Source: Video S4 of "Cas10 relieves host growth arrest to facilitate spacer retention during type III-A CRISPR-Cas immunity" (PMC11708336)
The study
The authors infect Staphylococcus aureus RN4220 carrying a plasmid-borne S. epidermidis type III-A CRISPR-Cas system with phage, and test how the spacer's target and the activities of the nucleases Cas10 and Csm6 affect the host.

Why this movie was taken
It is one of a set comparing spacers without Csm6 activity. Cells carry pCRISPR(dcsm6), encoding catalytically dead Csm6 (a non-specific RNase), and spacer spc15, which targets the gp15 transcript, expressed early in the phage cycle. Cells sit in a microfluidic chamber under flowing medium; phage ΦNM4γ4gfp is supplied for 20 min, then medium again. Single panel: phase contrast (grey, every 2 min) with GFP (green, every 10 min), expressed from the phage genome in infected cells. Imaged at 37°C, 100x; scale bar 10 µm. Printed labels run from "0 min pre-infection" to "600 min post-infection"; the pre- and post-infection clocks appear to be separate.

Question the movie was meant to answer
Without Csm6 activity, what happens to spc15 cells after phage is added, in growth, division, integrity and green signal?

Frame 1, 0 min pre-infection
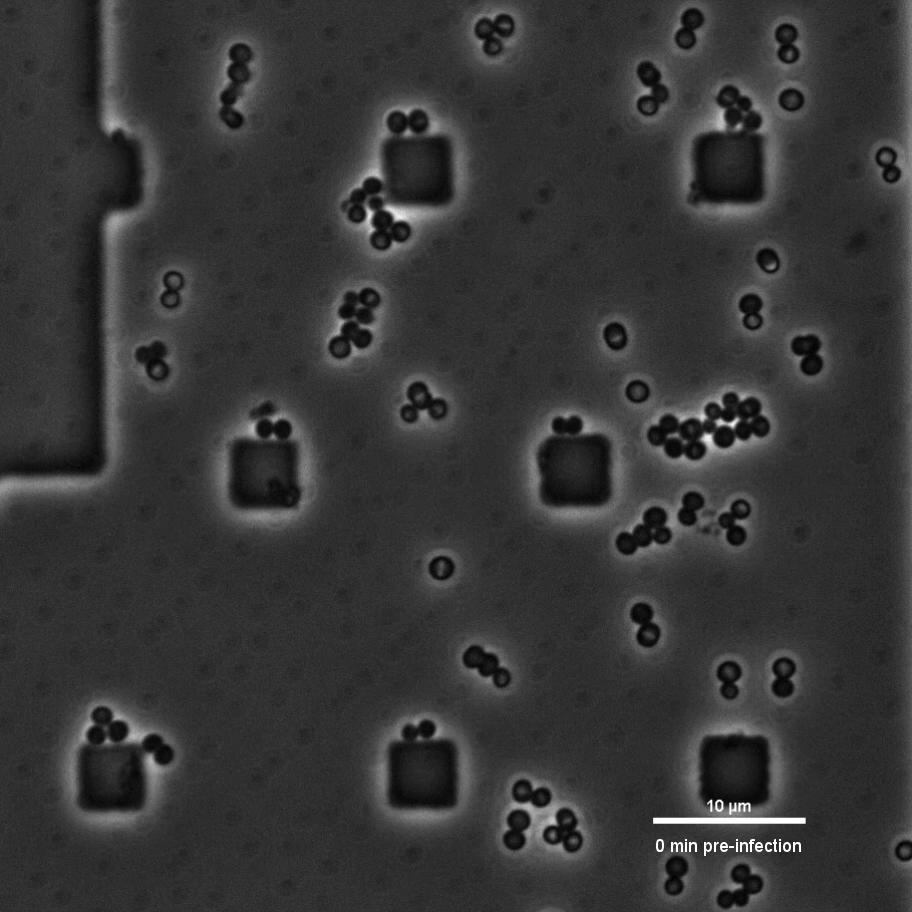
These are *Staphylococcus aureus* cocci trapped in a shallow, pillar-supported chamber and fed by flowing medium. Each coccus normally grows, builds a septum across its middle and splits into two daughters that often stay attached, so one founder becomes a pair, then a cluster.

Their plasmid encodes a type III-A CRISPR system. From other work, the Cas10-Csm complex uses its crRNA to recognise a complementary phage transcript; binding switches on Cas10's DNase, which attacks phage DNA, and its synthesis of cyclic oligoadenylates, which normally activate the RNase Csm6. Here Csm6 is catalytically dead, so defence must rest on Cas10 and cleavage of the target RNA by the complex. Because spc15 matches the early gp15 transcript, recognition should come while few phage genomes are present. The experiment asks whether this lets infected cells clear the phage and keep dividing, or whether they stall or lyse; GFP will report phage gene expression.

For now the population is uninfected and sparse. Most cells are intact, round and dense in phase contrast, as singles, pairs and small clusters, consistent with recent division, and a few show a probable septum. No GFP is evident. A few small, irregular remnants beside clusters are probably debris or dead cells that predate the phage.

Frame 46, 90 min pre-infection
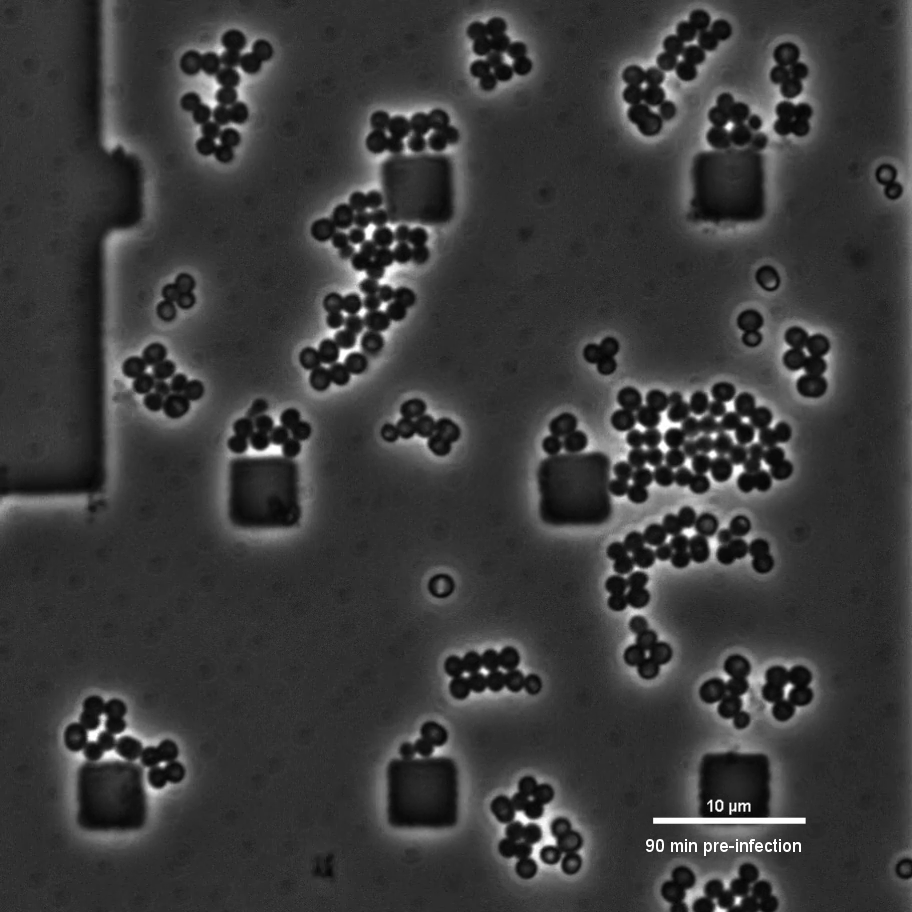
The uninfected cocci multiply steadily throughout and slightly faster toward the end. The area they cover grows by about a quarter in the first half hour and by about 30% in the last, and most clusters reach two to three times their starting count or more. Some groups, such as the row of three, only begin to divide after 30 min, probably as cells recover from loading or from an earlier, slower-growing state.

Daughters remain attached and spread in a single layer under the shallow roof, so neighbouring clusters merge. The short row of three has become two parallel rows, as expected if cells divide across the row; in *S. aureus*, each division plane is known to lie perpendicular to the previous one (PMC7427965).

Growth is uneven: a single cell with a septum-like line, another lone coccus and two pairs hardly change, and these often have paler interiors. They may be dormant or damaged. No GFP is evident, and the proliferation suggests that the CRISPR plasmid imposes no obvious block without its target transcript. This gives the baseline for judging infection.

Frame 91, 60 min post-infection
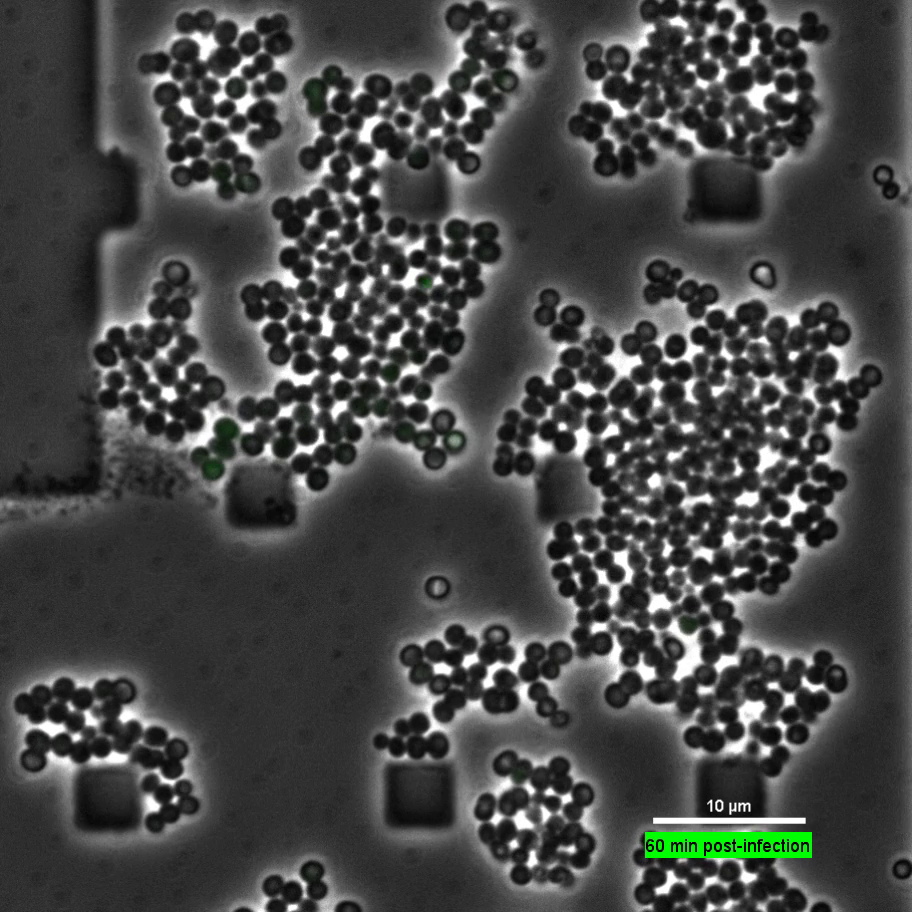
The cocci briefly check their growth while phage is supplied, then multiply again, and only a minority report phage gene expression. Growth is fast up to phage arrival, but the covered area then rises only about 3 to 4% per 10 min for the first 20 min, against about 13% just before. An isolated cluster that had just gone from 9 to about 18 cells stays unchanged until about 30 min. Growth then recovers to about 10% per 10 min. The dip coincides with the phage flow, but the change of fluid, phage binding or an early stress response could each cause it. It lifts too soon and too completely to be a lasting arrest.

GFP is first evident at about 40 min beside a pillar. By 60 min it marks about 25 cells or small groups, mostly dim and mostly in the clusters nearest the chamber wall. The delay probably combines adsorption, DNA injection, expression and GFP maturation.

GFP shows that a phage genome was expressed, not that immunity failed: gp15 must be transcribed before the complex can recognise it, so some GFP may precede clearance by Cas10. Dark neighbours may be uninfected or may have destroyed the phage early.

Most GFP-positive cells remain intact, though one is unusually pale, perhaps damaged. No wave of lysis is visible. A lone, GFP-negative coccus that never grew has turned paler and misshapen, probably from earlier damage.

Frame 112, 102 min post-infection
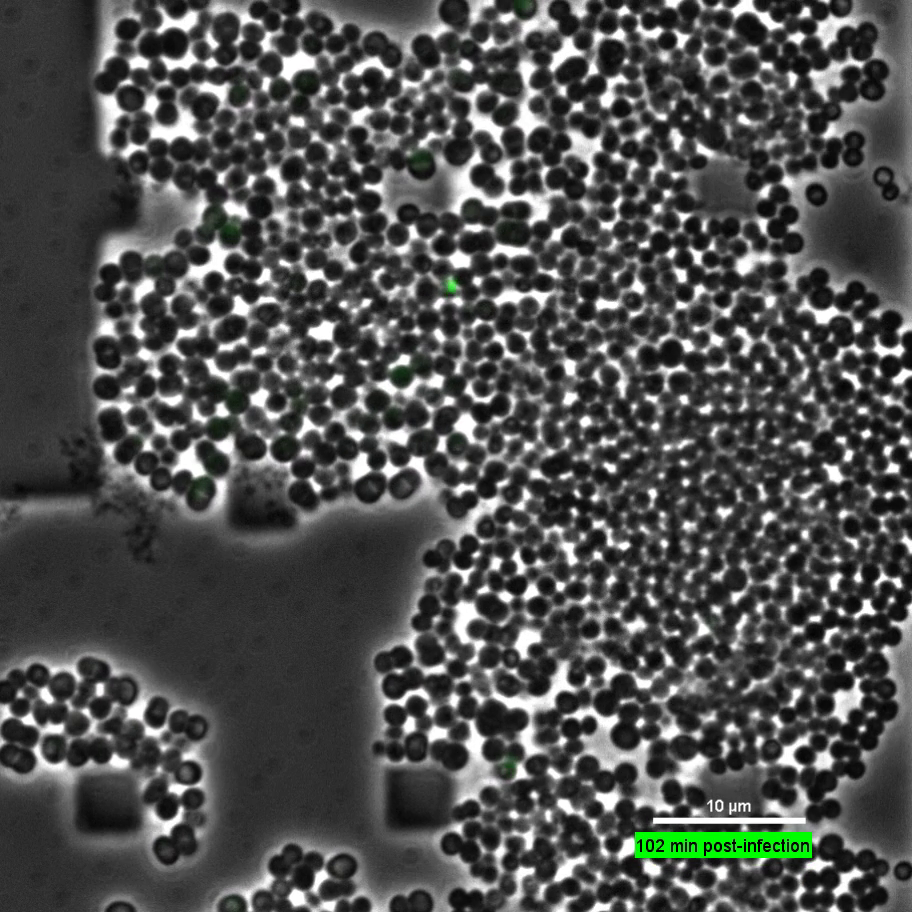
The culture keeps proliferating without visible collapse: in about 40 min cell numbers rise by at least 60%, and the cocci merge into an almost continuous sheet, with crowded central cells apparently overlapping. Sustained division more than an hour after phage exposure, with no gaps opening through lysis in the sheet, suggests that phage spread is contained. Low initial infection could also contribute.

GFP stays in about 25 to 30 small groups of cells, and the GFP-positive area peaks near 80 min before shrinking. The early reporters beside a pillar become dimmer while cells around them multiply, and several faint positives stay intact. This fits Cas10-Csm stopping phage expression after early gp15 recognition, leaving stable GFP to be diluted by growth, though bleaching could contribute. A few cells do the opposite: one compact signal brightens about fourfold in place, and two dim cells strengthen by 100 min, perhaps through continued phage expression. Their neighbours do not light up in turn.

The isolated pillar cluster expands less, and many of its cells look larger or paired, probably reflecting delayed division or separation. One small coccus at its edge has gone progressively pale since about 90 min while its neighbours stay dense, so it is probably losing its contents. It carries no clear GFP, so phage need not be the cause.

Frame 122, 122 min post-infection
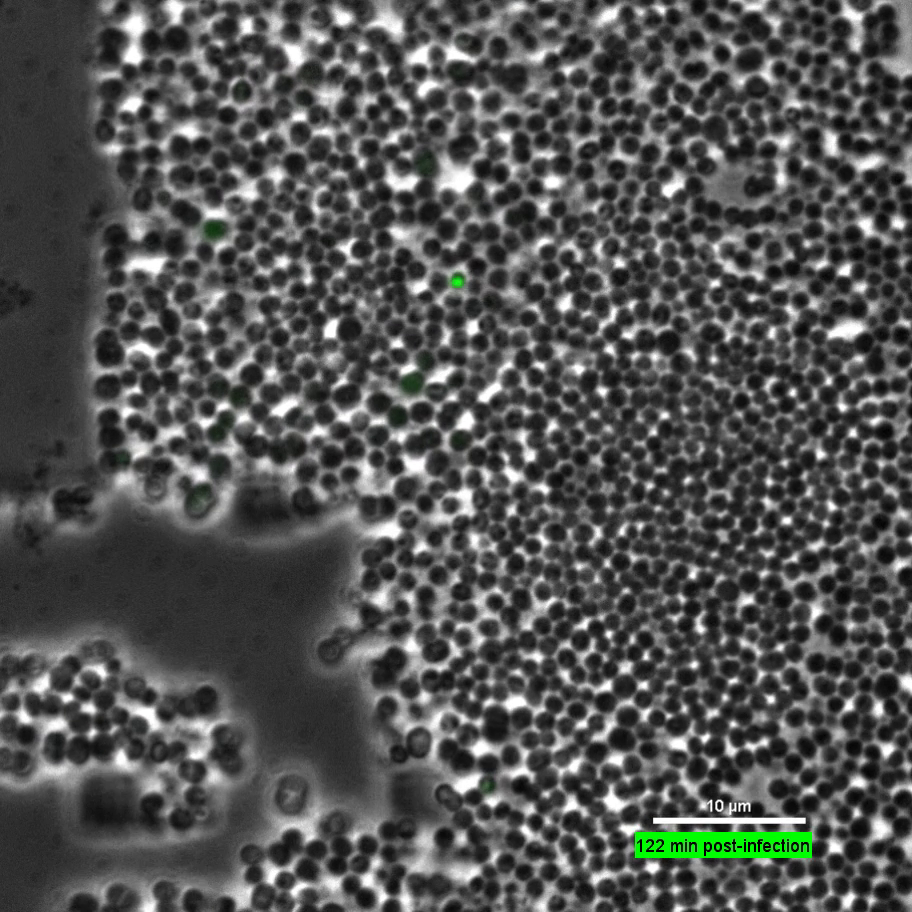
The cocci are still multiplying, now mainly by filling the space left to them. Dividing cells close the gaps around pillars and at the far margin, the free edge advances about 4 to 5 µm into the open notch, and the small cluster below joins the main sheet. Two hours after phage exposure no spreading lysis is evident, which further supports contained infection.

Single cells can still die. The pale coccus at the edge of the slow, isolated cluster is now a hollow remnant, and small fragments lie among cells nearby. Its neighbours do not follow, so this is an isolated death rather than a lysis front, and nothing links it to phage.

GFP-positive cells remain few and their total area falls by about half from 100 to 120 min, including the positives beside the pillars, as expected if expression has stopped and growth dilutes stable GFP. The brightest reporter is confined to one compact coccus whose neighbours stay unlit, so it shows no sign of seeding a local burst. It and a larger positive coccus near the side wall grow brighter instead, so these two probably still express phage genes or are arrested and retaining GFP.

Several cells at the free edge also look paler and ring-like. Pillars blur too, so defocus probably explains much of this, perhaps as crowding lifts cells or the roof; it is not good evidence of lysis.

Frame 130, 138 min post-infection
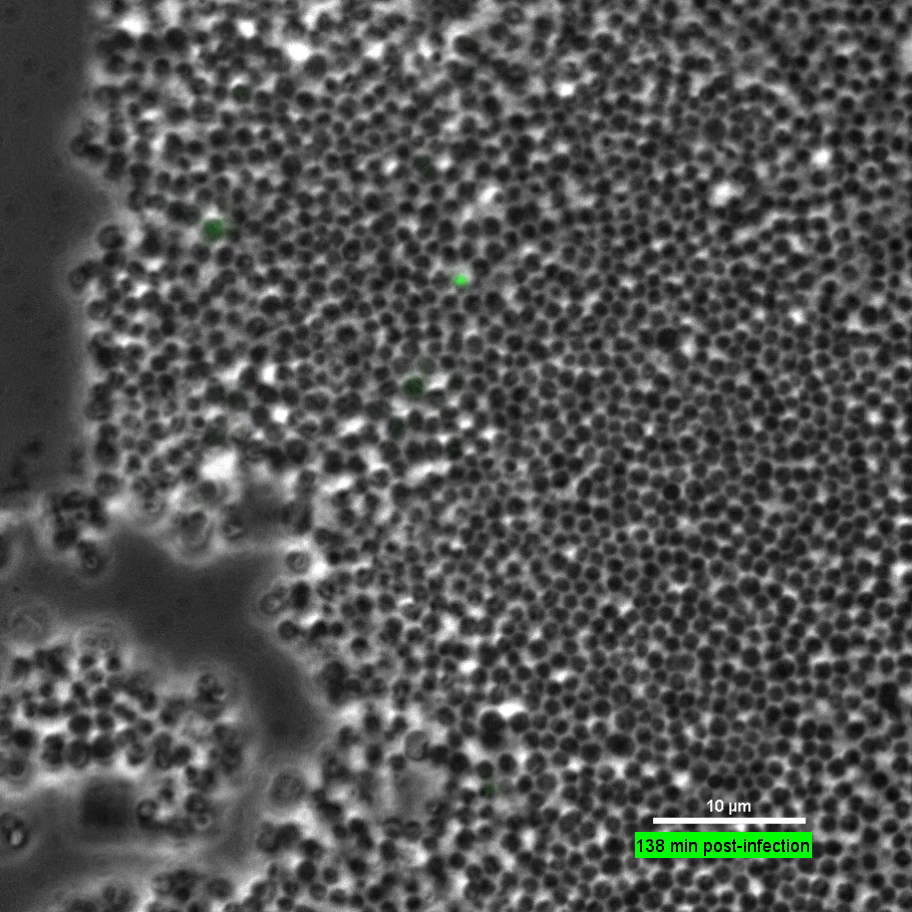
The cocci keep multiplying, and with little open floor left the growing sheet is pushed outward. Remaining gaps close, cells pack more tightly, and the edge moves about 4 to 5 µm into the notch over 16 min, overrunning part of a pillar and narrowing the channel to the slow cluster. This probably combines division at the edge with pressure from cells behind it. Many cells look smaller, but progressive defocus and overlap prevent reading this as a real size change.

GFP does not spread. The compact bright reporter persists, slightly dimmer, and its neighbours stay unlit. Two larger, dim positives stay nearly in place without resolving into GFP-positive daughters, so they may be arrested after phage expression; several fainter signals fade, consistent with dilution, bleaching or defocus.

The isolated cluster still expands little, and a pale, cross-septated group beside it barely changes, probably stalled or damaged. No lysis front is evident, so phage spread still appears contained without Csm6 activity.

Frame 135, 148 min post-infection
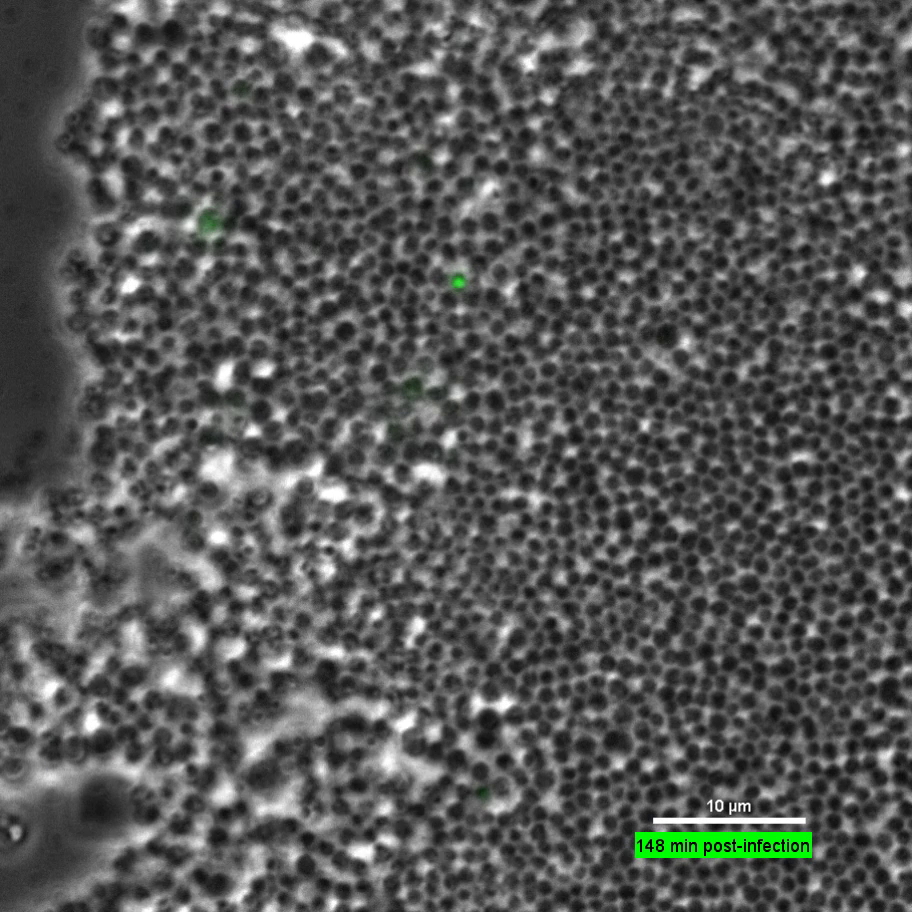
The crowded sheet gives way into the last open space, joining the once-isolated cluster. Cells bridge the 4 to 5 µm channel within about 2 min, then fill most of the remaining gap over the next 8. The first surge is far too quick for division there, since the population earlier took roughly an hour to double. Growth throughout the sheet probably built up pressure, and packed cocci then slid or spilled into the space, perhaps helped by flow. The free edge elsewhere creeps out only about 1 to 2 µm. Cells in the filled zone overlap and are defocused, so their mottled look is not evidence of lysis.

GFP-positive cells remain few. The compact bright coccus persists with unlit neighbours, and one of the two larger dim positives fades while the other brightens slightly, again without clear GFP-positive daughters. Fading fits lost phage expression, but bleaching or defocus could also cause it. The culture still behaves as a growing population, with no sign that phage is spreading.

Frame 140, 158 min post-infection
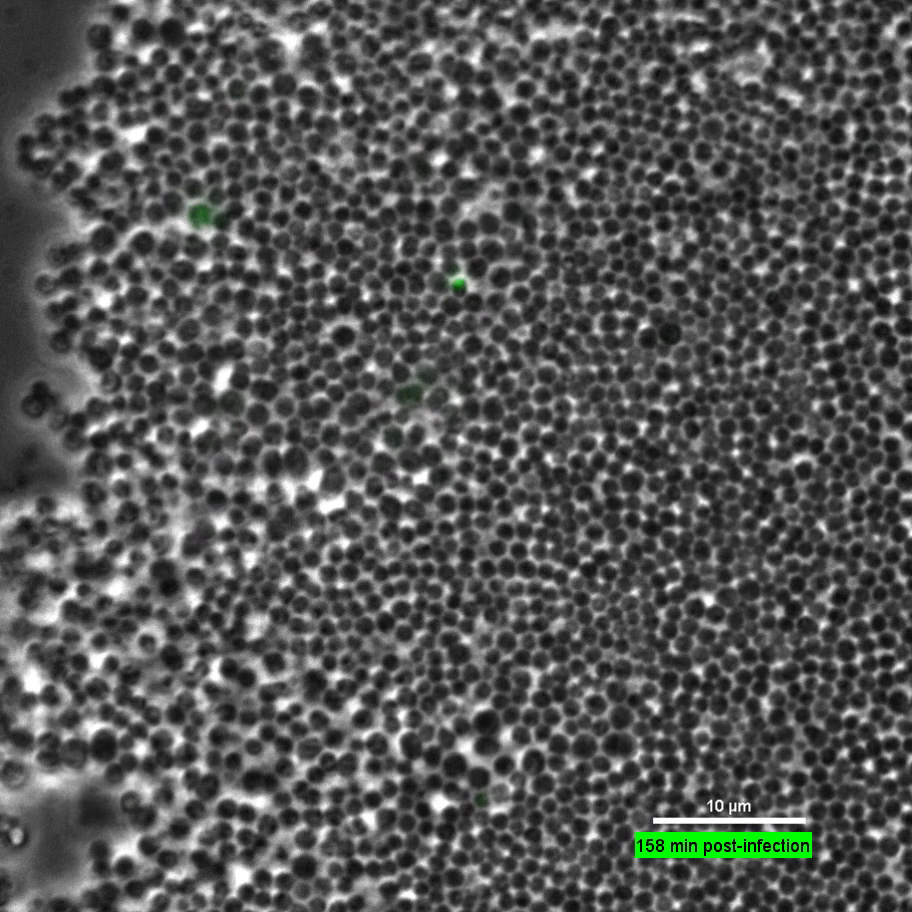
The sheet consolidates its new ground: the cocci that spilled into the former channel now form a mostly continuous layer, and the last cell-free crevices near the notch close by 158 min. As focus improves, the mottled zone resolves into dense, round, mostly intact cocci, which strengthens the earlier view that overlap and defocus, not lysis, made it look disordered. The apparently small cells also look larger again, so that was probably optical too.

Dividing cells still push the sheet outward. The free edge advances about 2 to 3 µm into the notch, faster than in the previous interval, and a few cocci appear just beyond it in the last 2 min, probably shed from the edge or carried by flow.

GFP-positive cells remain few. The compact reporter and the larger positive near the edge persist, other signals stay faint, and no neighbours light up. Phage expression therefore shows no sign of spreading, although persistent GFP cannot distinguish arrested cells from survivors.

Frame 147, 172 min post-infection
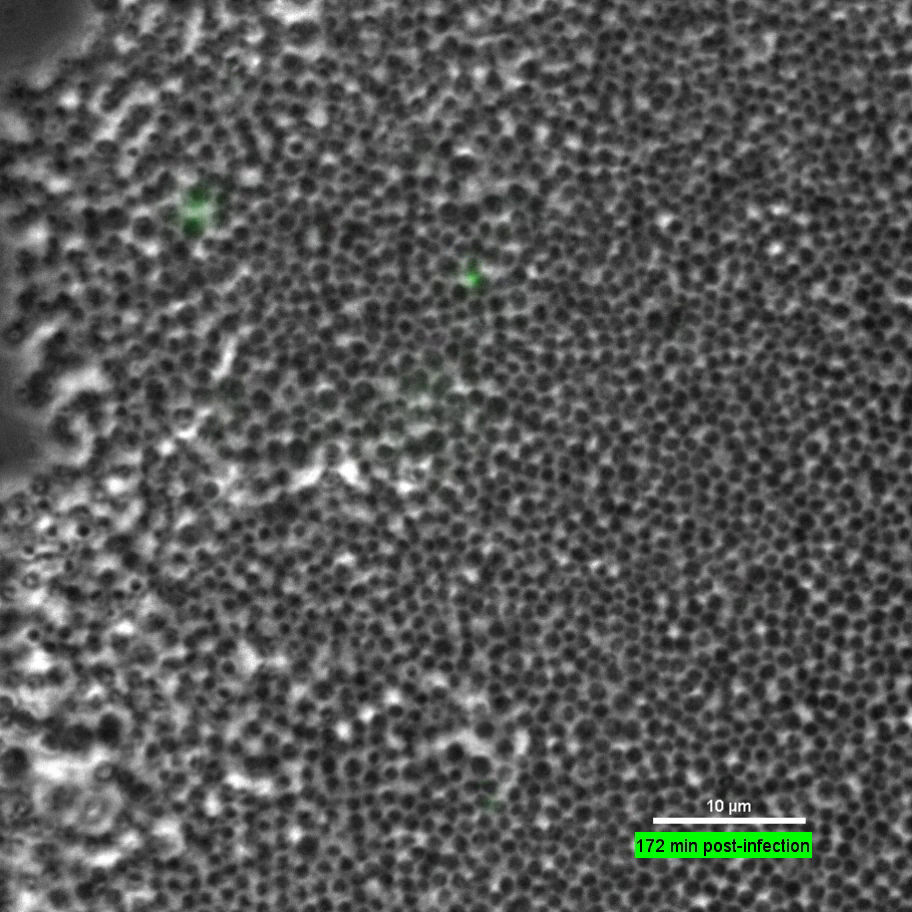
The crowded sheet takes over the remaining notch. The free edge keeps moving outward at about 0.2 to 0.3 µm per minute, similar to the previous interval, and cocci cover most of the open strip by about 168 min, some 1 to 3 µm farther out. The steady pace and the supply of cells from behind suggest that growth across the sheet pushes packed cells into open space, rather than local division at the edge. Cells also begin to enter the small pocket farther down that edge by 172 min.

Many cocci look smaller or ringed by the end, but the change affects the whole sheet at once, so defocus and stacking explain it better than shrinkage or lysis. Any lift of the roof or cells is a guess.

GFP remains confined to the same few sites. The compact reporter moves about 1 µm with its surroundings and blurs. The larger positive near the edge grows brighter until about 168 min, which suggests that this one cell is still making GFP; at 172 min it looks wider and fainter as the sheet defocuses, though damage to that cell cannot be excluded. No surrounding gap opens and GFP does not continue outward, so phage spread still appears contained.

